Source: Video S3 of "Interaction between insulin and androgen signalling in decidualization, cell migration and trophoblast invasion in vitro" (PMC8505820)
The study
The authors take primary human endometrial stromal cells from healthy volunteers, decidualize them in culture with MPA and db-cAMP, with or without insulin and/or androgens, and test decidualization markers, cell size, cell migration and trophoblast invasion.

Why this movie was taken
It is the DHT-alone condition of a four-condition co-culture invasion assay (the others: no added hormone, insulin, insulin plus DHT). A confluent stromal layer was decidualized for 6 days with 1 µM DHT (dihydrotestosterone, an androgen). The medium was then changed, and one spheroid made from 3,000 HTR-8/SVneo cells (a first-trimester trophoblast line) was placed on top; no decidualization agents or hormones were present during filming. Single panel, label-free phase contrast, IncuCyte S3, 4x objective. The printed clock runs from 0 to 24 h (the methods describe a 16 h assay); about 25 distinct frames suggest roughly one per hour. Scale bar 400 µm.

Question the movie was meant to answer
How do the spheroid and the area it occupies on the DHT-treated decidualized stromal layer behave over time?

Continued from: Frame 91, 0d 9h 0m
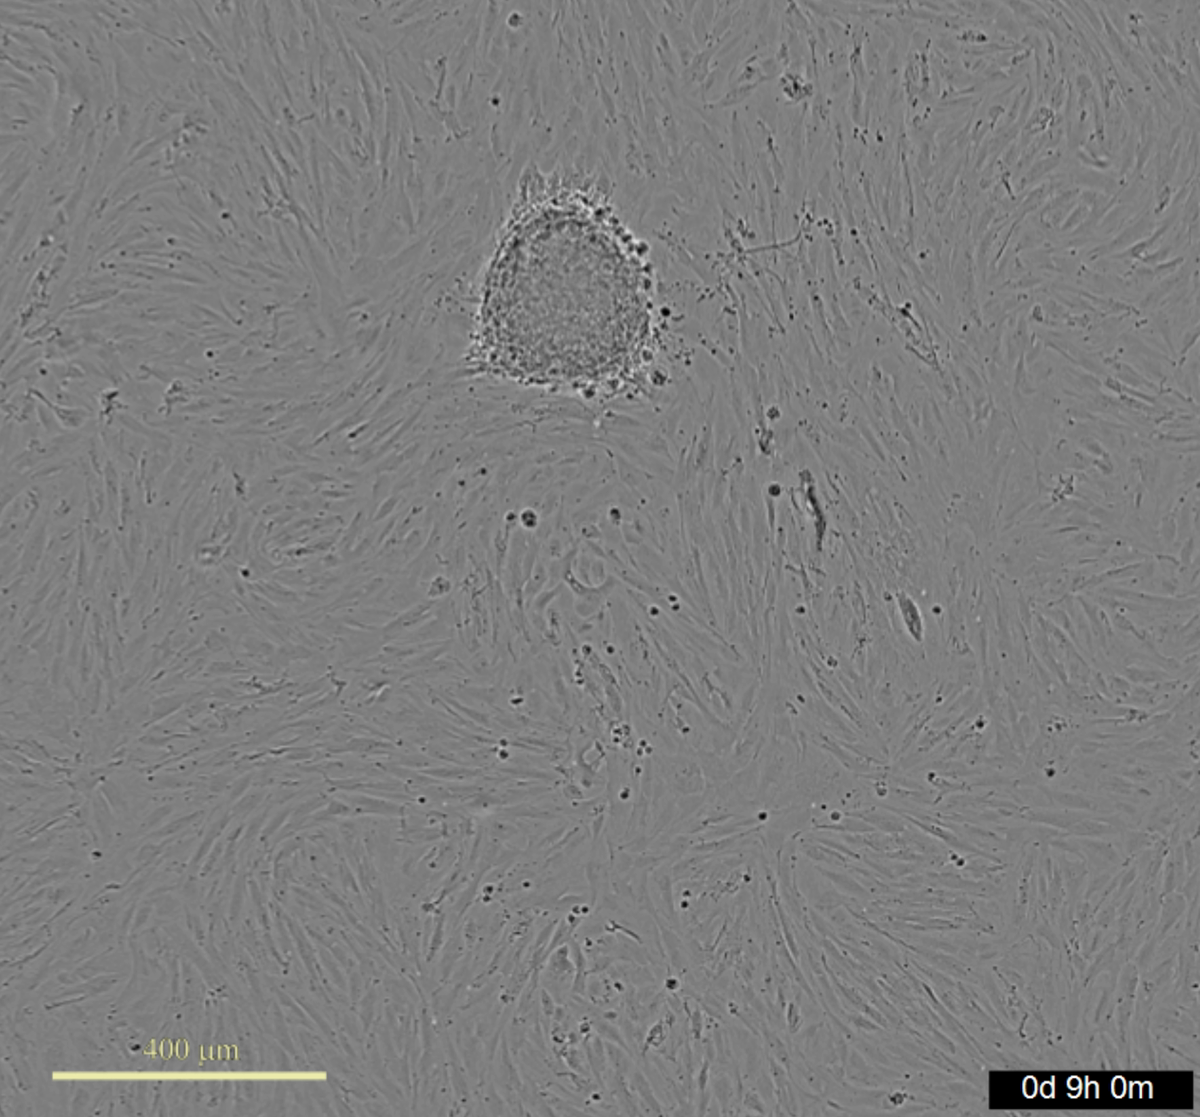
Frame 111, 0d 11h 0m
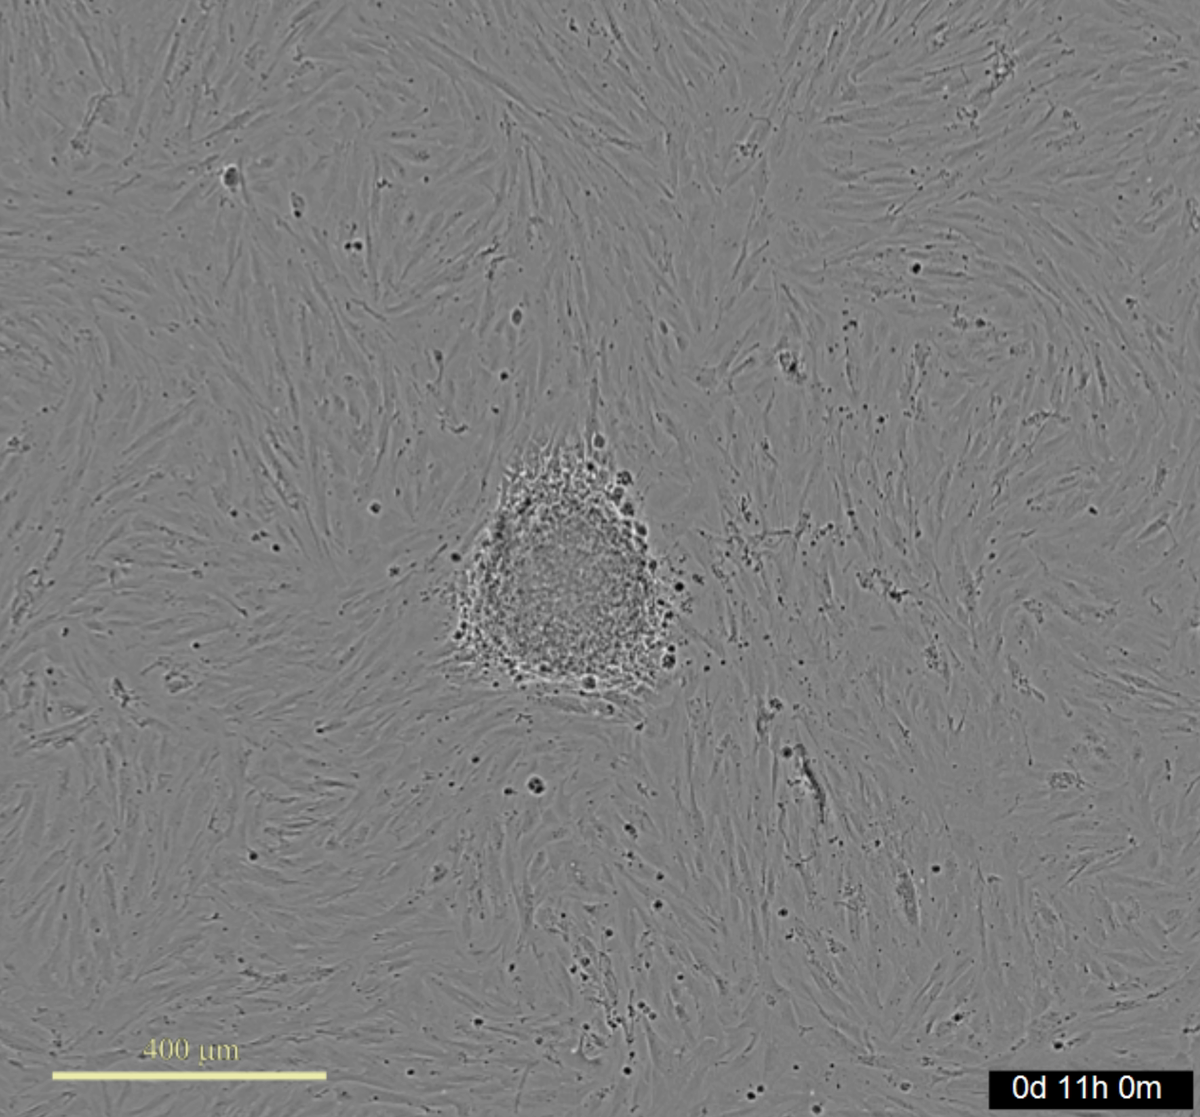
The trophoblasts are shifting from isolated protrusions to broad spreading, and the spheroid is beginning to flatten onto the stroma. The cell mass widens at its base from about 280 to 330 µm, mostly in the second hour, while keeping its place among stromal landmarks. The crisp dark rim of the core breaks into a granular margin, probably as outer cells loosen from their neighbours and the ball thins at its edge, though a small focus change could soften it too.

The upper front moves about 25 µm farther along the stromal grain, about as far as each flank, and its comb fills in behind the tips, as if cell bodies follow protrusions that have already adhered. Both lower corners push outward, the right one newly so, while the edge between them stays fairly straight against tangential stromal cells, again consistent with contact guidance. A smooth, lens-shaped strip now lies just below that edge and is probably a flattened stromal cell. Rounded bodies along the upper right have not flattened and are probably loose or dying cells. No open gap separates stroma from the margin, so spreading is clear but penetration is not.

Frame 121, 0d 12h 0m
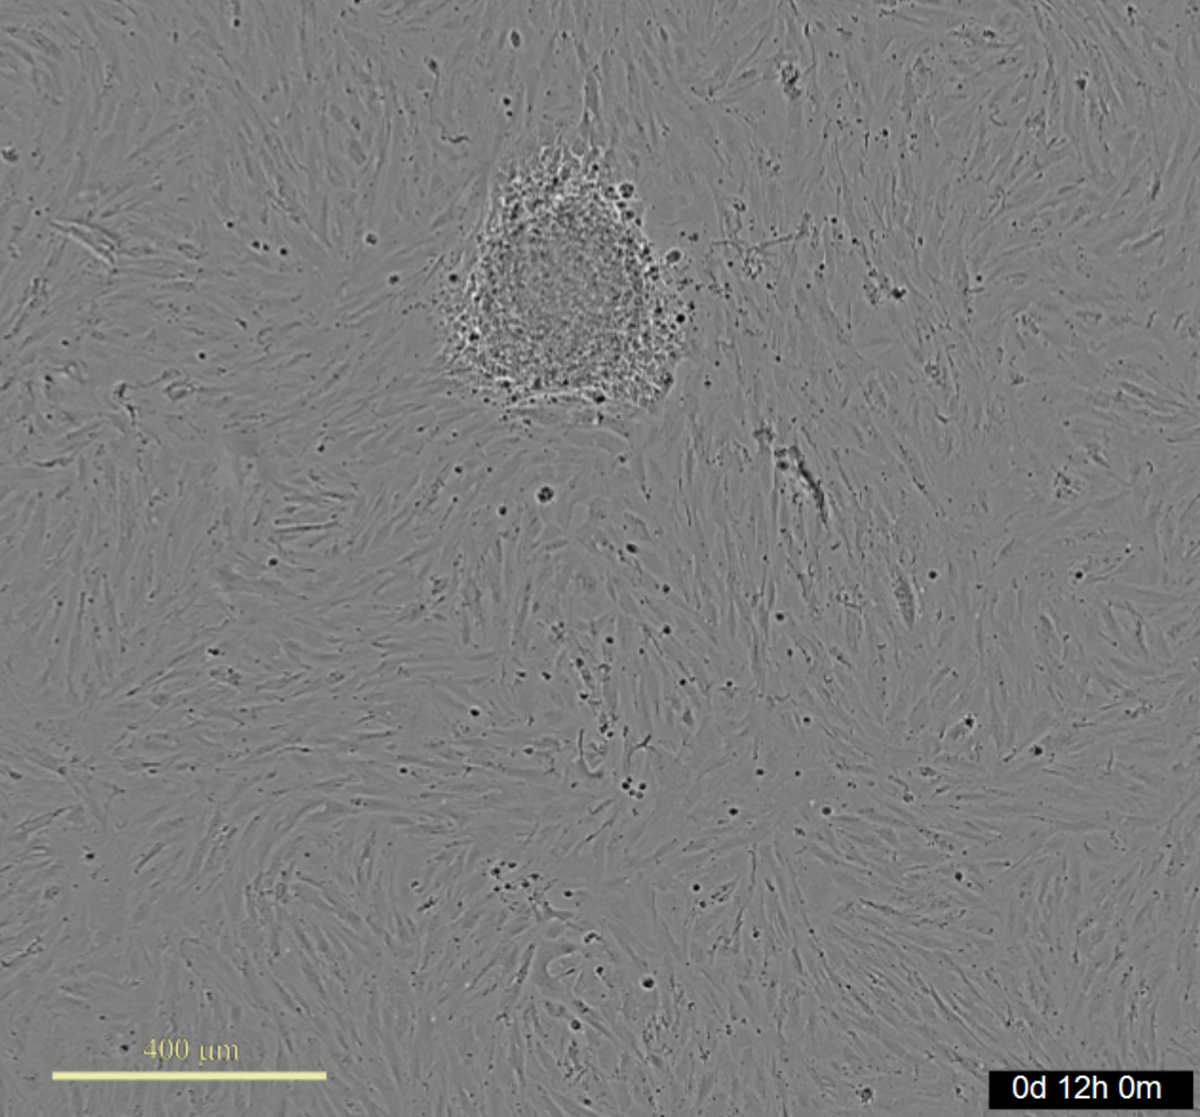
The trophoblasts keep spreading, and the advance is now mainly sideways at the base of the spheroid. Measured against stromal landmarks, the mass stays put while the field shifts, and its base widens from about 330 to 360 µm. The lower-right corner gains most: the granular belt there broadens, so the dense centre grades into the margin. Rim cells are probably flattening and moving outward while cells from the ball settle in behind them, turning height into contact area.

The upper comb hardly lengthens. The lower edge still bows little between its two advancing corners, and slender stromal cells lie along it, which again fits contact guidance or a local barrier to advance.

Several rounded bodies on the right flank changed position; one now sits just off the margin and another has gone from the upper tip. That supports their being loose or dying cells rather than invaders. Stroma still meets the margin without a visible gap, so this frame adds spreading but no clear evidence of penetration.

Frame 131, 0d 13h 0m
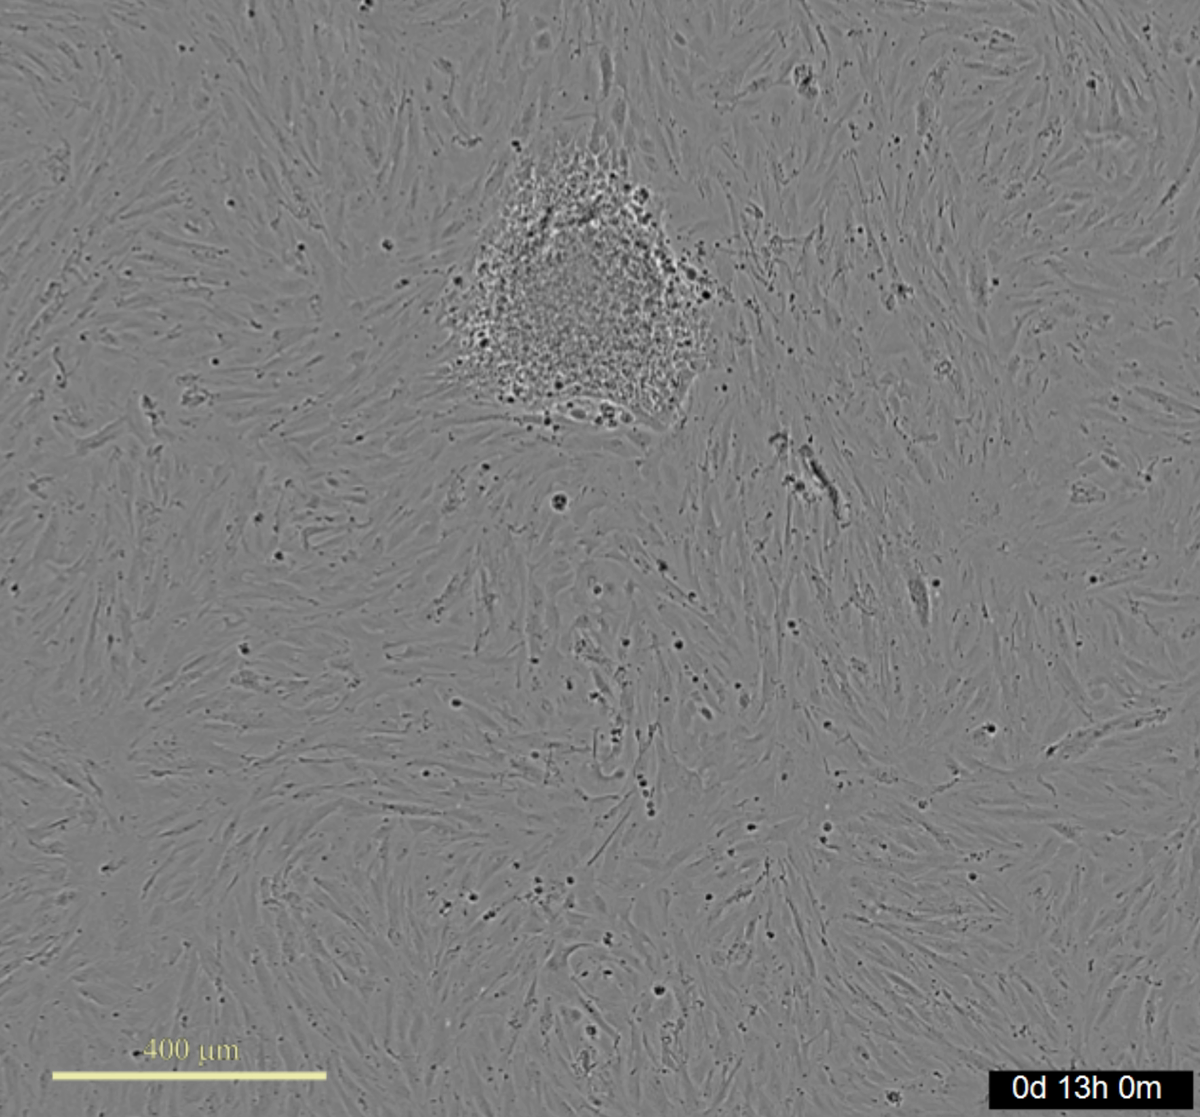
The trophoblasts keep converting the ball into a flat sheet, now advancing on both flanks. Measured against stromal landmarks, which shifted with the field, each side gains roughly 10–20 µm, and the base widens from about 360 to 395 µm. The mass is becoming triangular: the dense centre blends into its broad base, while short dark creases at the top separate it from the thinner fringe. Cells are probably feeding outward from the ball, although a focus change could sharpen those creases.

At the lower-right corner, a smooth, thin, inward-curving edge now spans the tip, suggesting flattened cells pulling between adhesion sites.

Along the slow lower edge, the smooth strip that already lay between trophoblasts and the tangential stromal cells at 12 h has become a sharply outlined, lens-shaped pocket about 110 µm long. It holds several rounded bodies and one short, elongated one. The stroma at the margin is therefore changing: a stromal cell there may be contracting or being pushed aside, or the pocket may simply trap loose or dying cells. Penetration remains unproven.

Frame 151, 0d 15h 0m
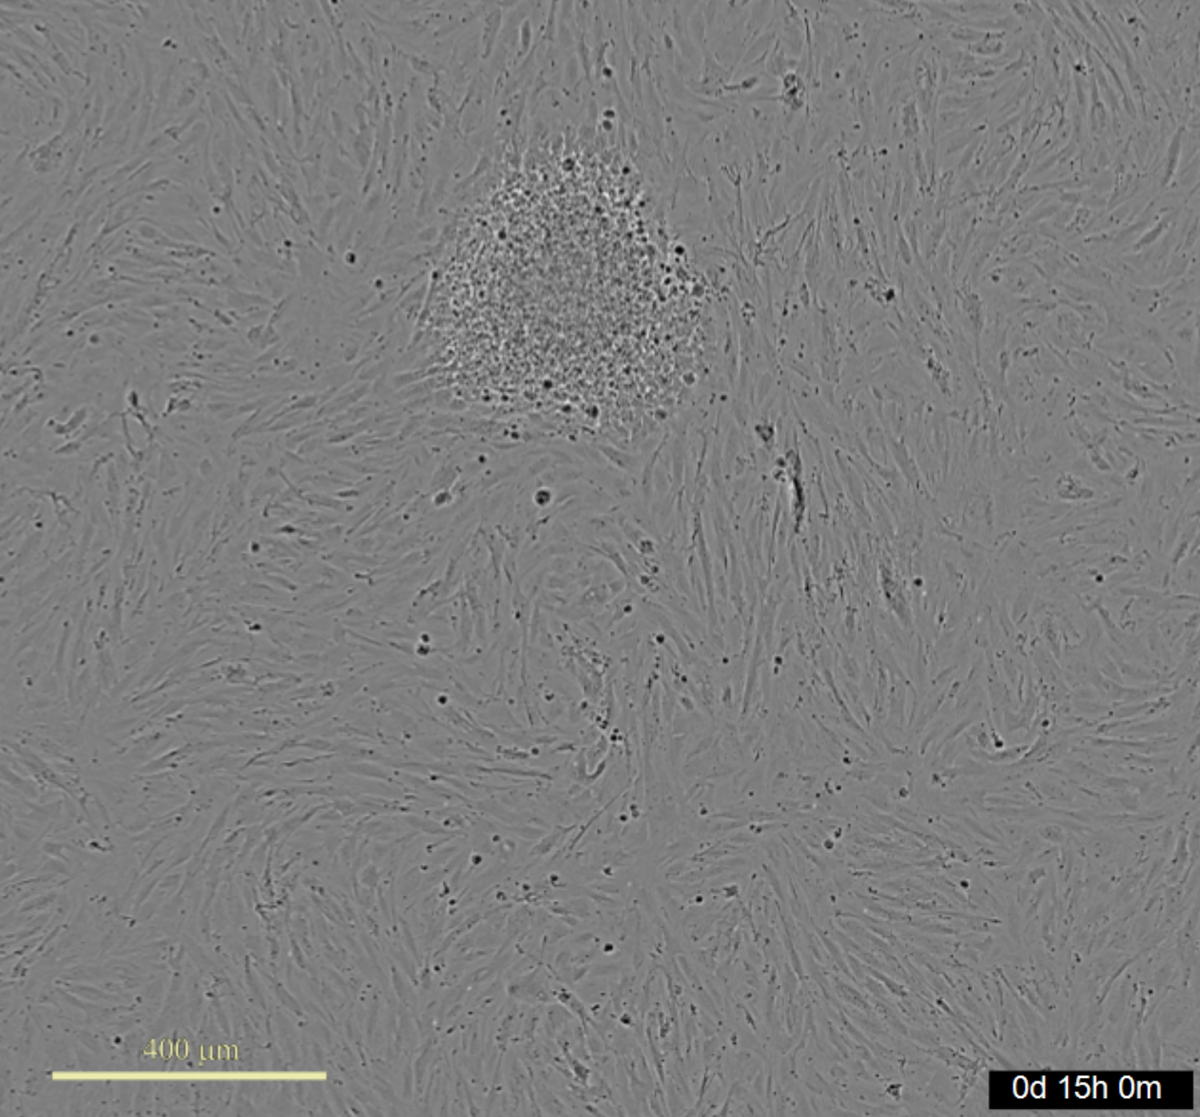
The trophoblasts have largely turned the ball into a low, broad mound, so the cohesive core that dominated the early hours is dissolving into the spreading sheet. At 14 h a dense centre still stands out; by 15 h its outline is almost gone and one granular texture runs nearly to the margin. Cells from the interior have probably moved down and outward, although focus may exaggerate the blending. Spreading is slower: the width grows from about 395 to 425 µm over two hours.

The slow lower edge is now catching up. Trophoblasts have closed the lens-shaped pocket within the first hour, and the edge then bulges roughly 20 µm, so the tangential stromal cells only delayed them. The pocket was therefore transient and not evidence of lasting stromal clearing. The thin, taut lower-right edge has also filled in.

Dark rounded bodies now dot the mass and its rim, probably dying or loosely attached cells. Stroma still meets the margin closely, leaving penetration unresolved.

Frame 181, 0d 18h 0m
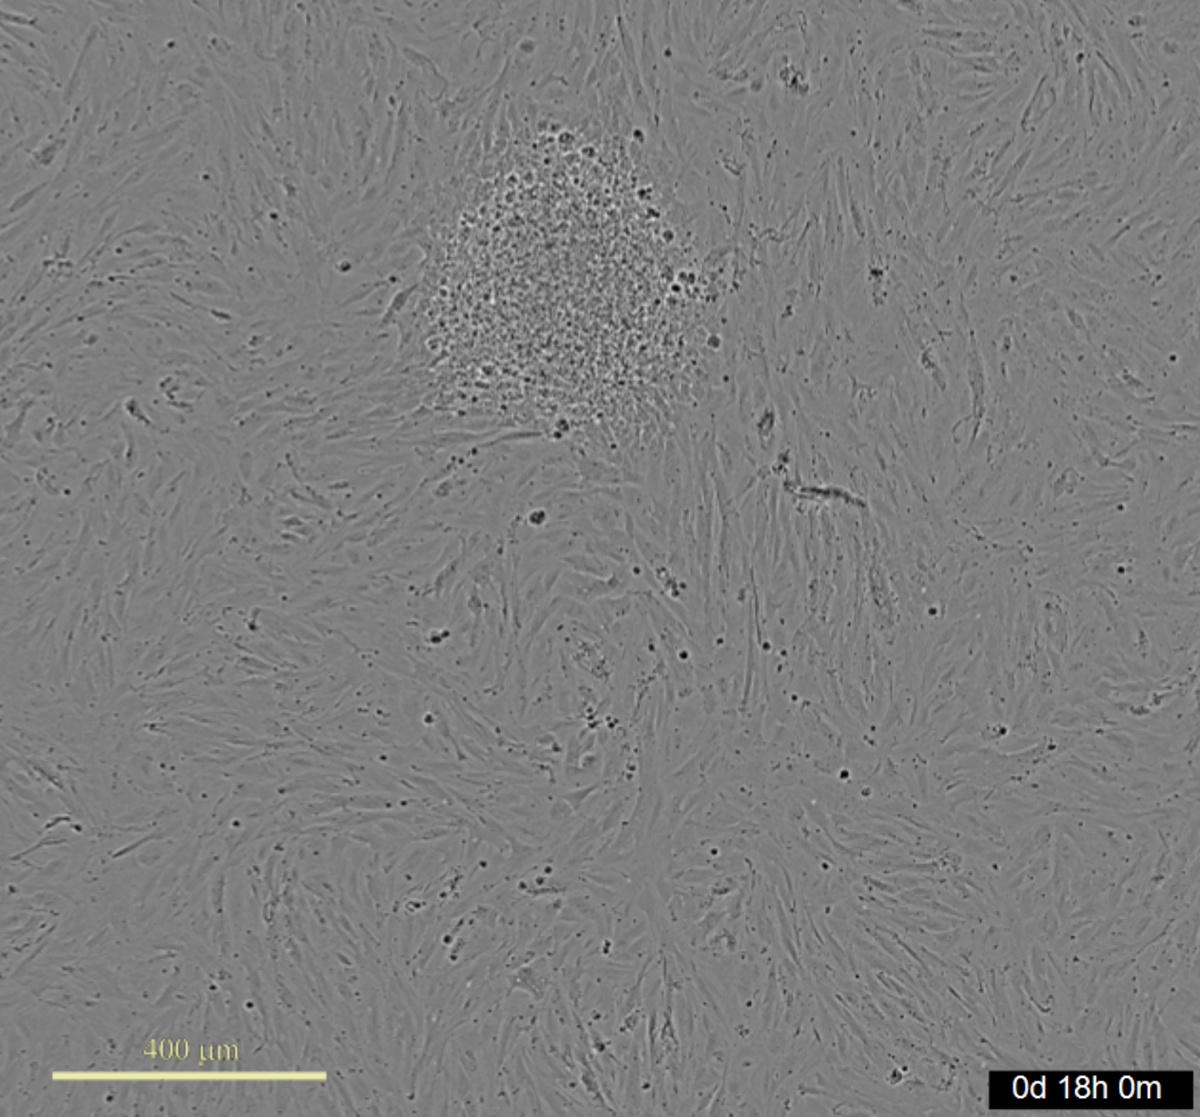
The trophoblast mound keeps spreading on all sides, more slowly now and fastest at its lower-right edge. Its width grows only about 20–25 µm in three hours and the upper front gains about 15 µm, while the lower-right margin advances roughly 30 µm relative to stromal landmarks. There a fringe of fine, near-parallel projections appears by 16 h and lengthens through 18 h, pointing along the stromal grain. This strengthens contact guidance: protrusions probably follow aligned stromal cells or their matrix. The last trace of a dense core is gone, and coarser, more separate granules fill the mound, consistent with thinning and looser packing.

By 17 h a straight, slender stromal strand, about 170–200 µm long, lies against the lower-left margin and persists. A dark, elongated cell also stands out at the left flank. Stromal cells may be stretched, compressed or pushed aside there, but no clear gap opens, so clearing and penetration remain unproven. Rounded cells persist on the right flank and become conspicuous at the top by 18 h; they could be dying, loosely attached or dividing.

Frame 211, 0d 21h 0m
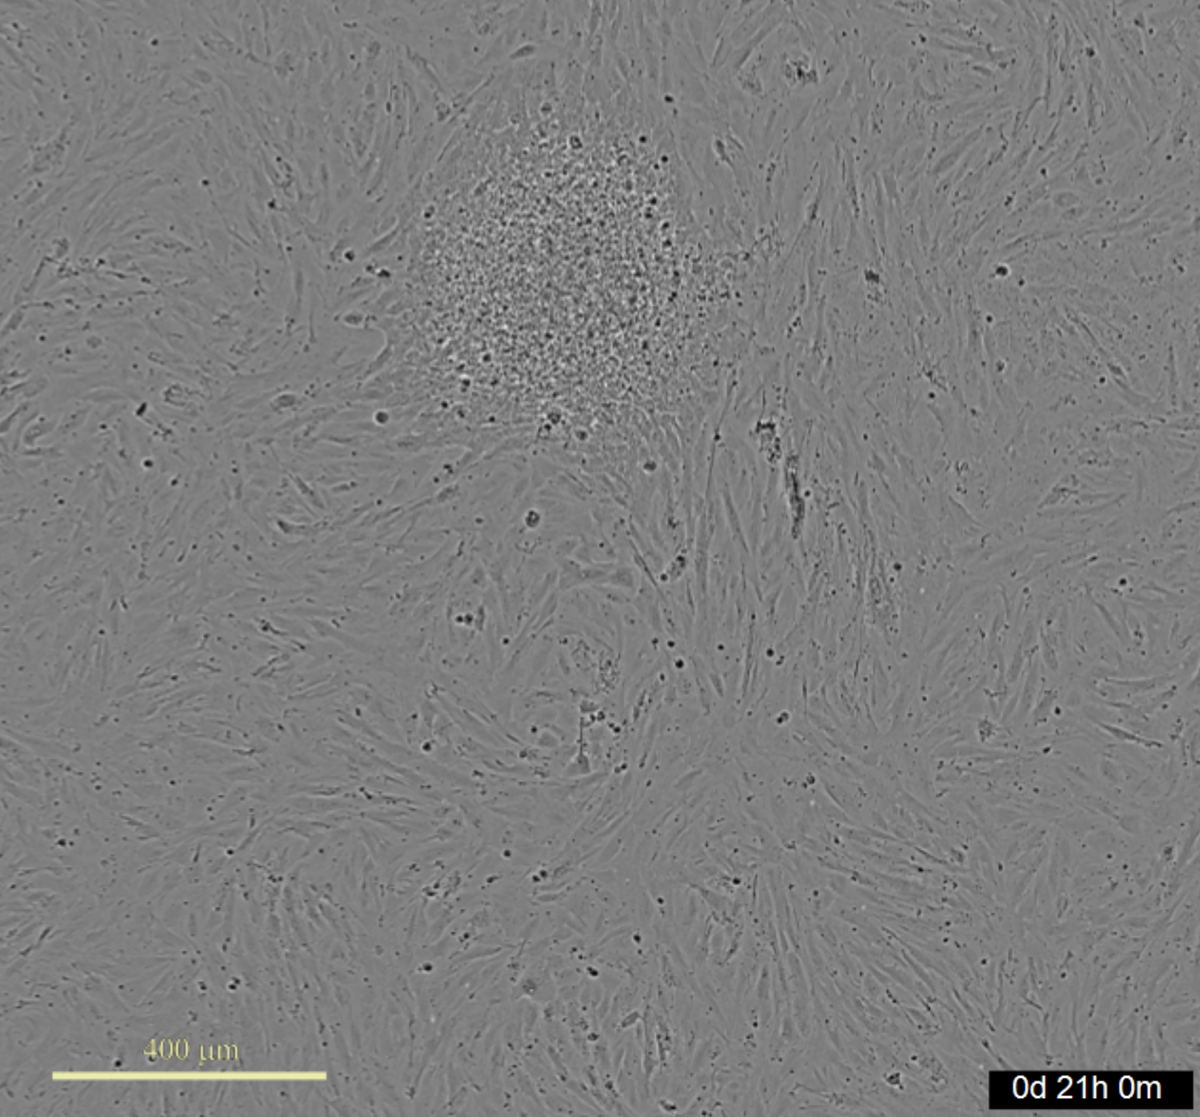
The trophoblast mound keeps thinning and spreading, and its margin now grades into the stroma instead of ending at an edge. Its width grows only modestly, perhaps 20–30 µm in three hours. It lengthens more along the stromal grain: the lower-right fringe advances roughly 30 µm, mostly after 19 h, and the upper front about 25 µm, also as fine, thin outlines. At the lower right the projections become a loose mesh of slender outlines. Whole cells have probably followed the protrusions, loosening from neighbours while still moving as a group. The mesh could mean trophoblasts slipping between stromal cells, but crawling over them would look similar, so penetration stays unproven.

The straight strand at the lower-left margin loses definition by 21 h among obliquely aligned stromal cells, so it was not a lasting barrier. Stromal cells there have probably realigned or been overgrown. Farther up the left flank, a smooth, granule-free bay up to about 75 µm across lies just outside the mound at 21 h, bounded by a curved cell edge that was closer to the mound at 18 h. It is either a broad, flat cell or a bare patch left by stromal retraction; phase contrast cannot tell.

The rounded cells conspicuous on the right flank vanish within an hour, while others appear elsewhere and shift position, fitting transient rounding, shedding or drifting dead cells.

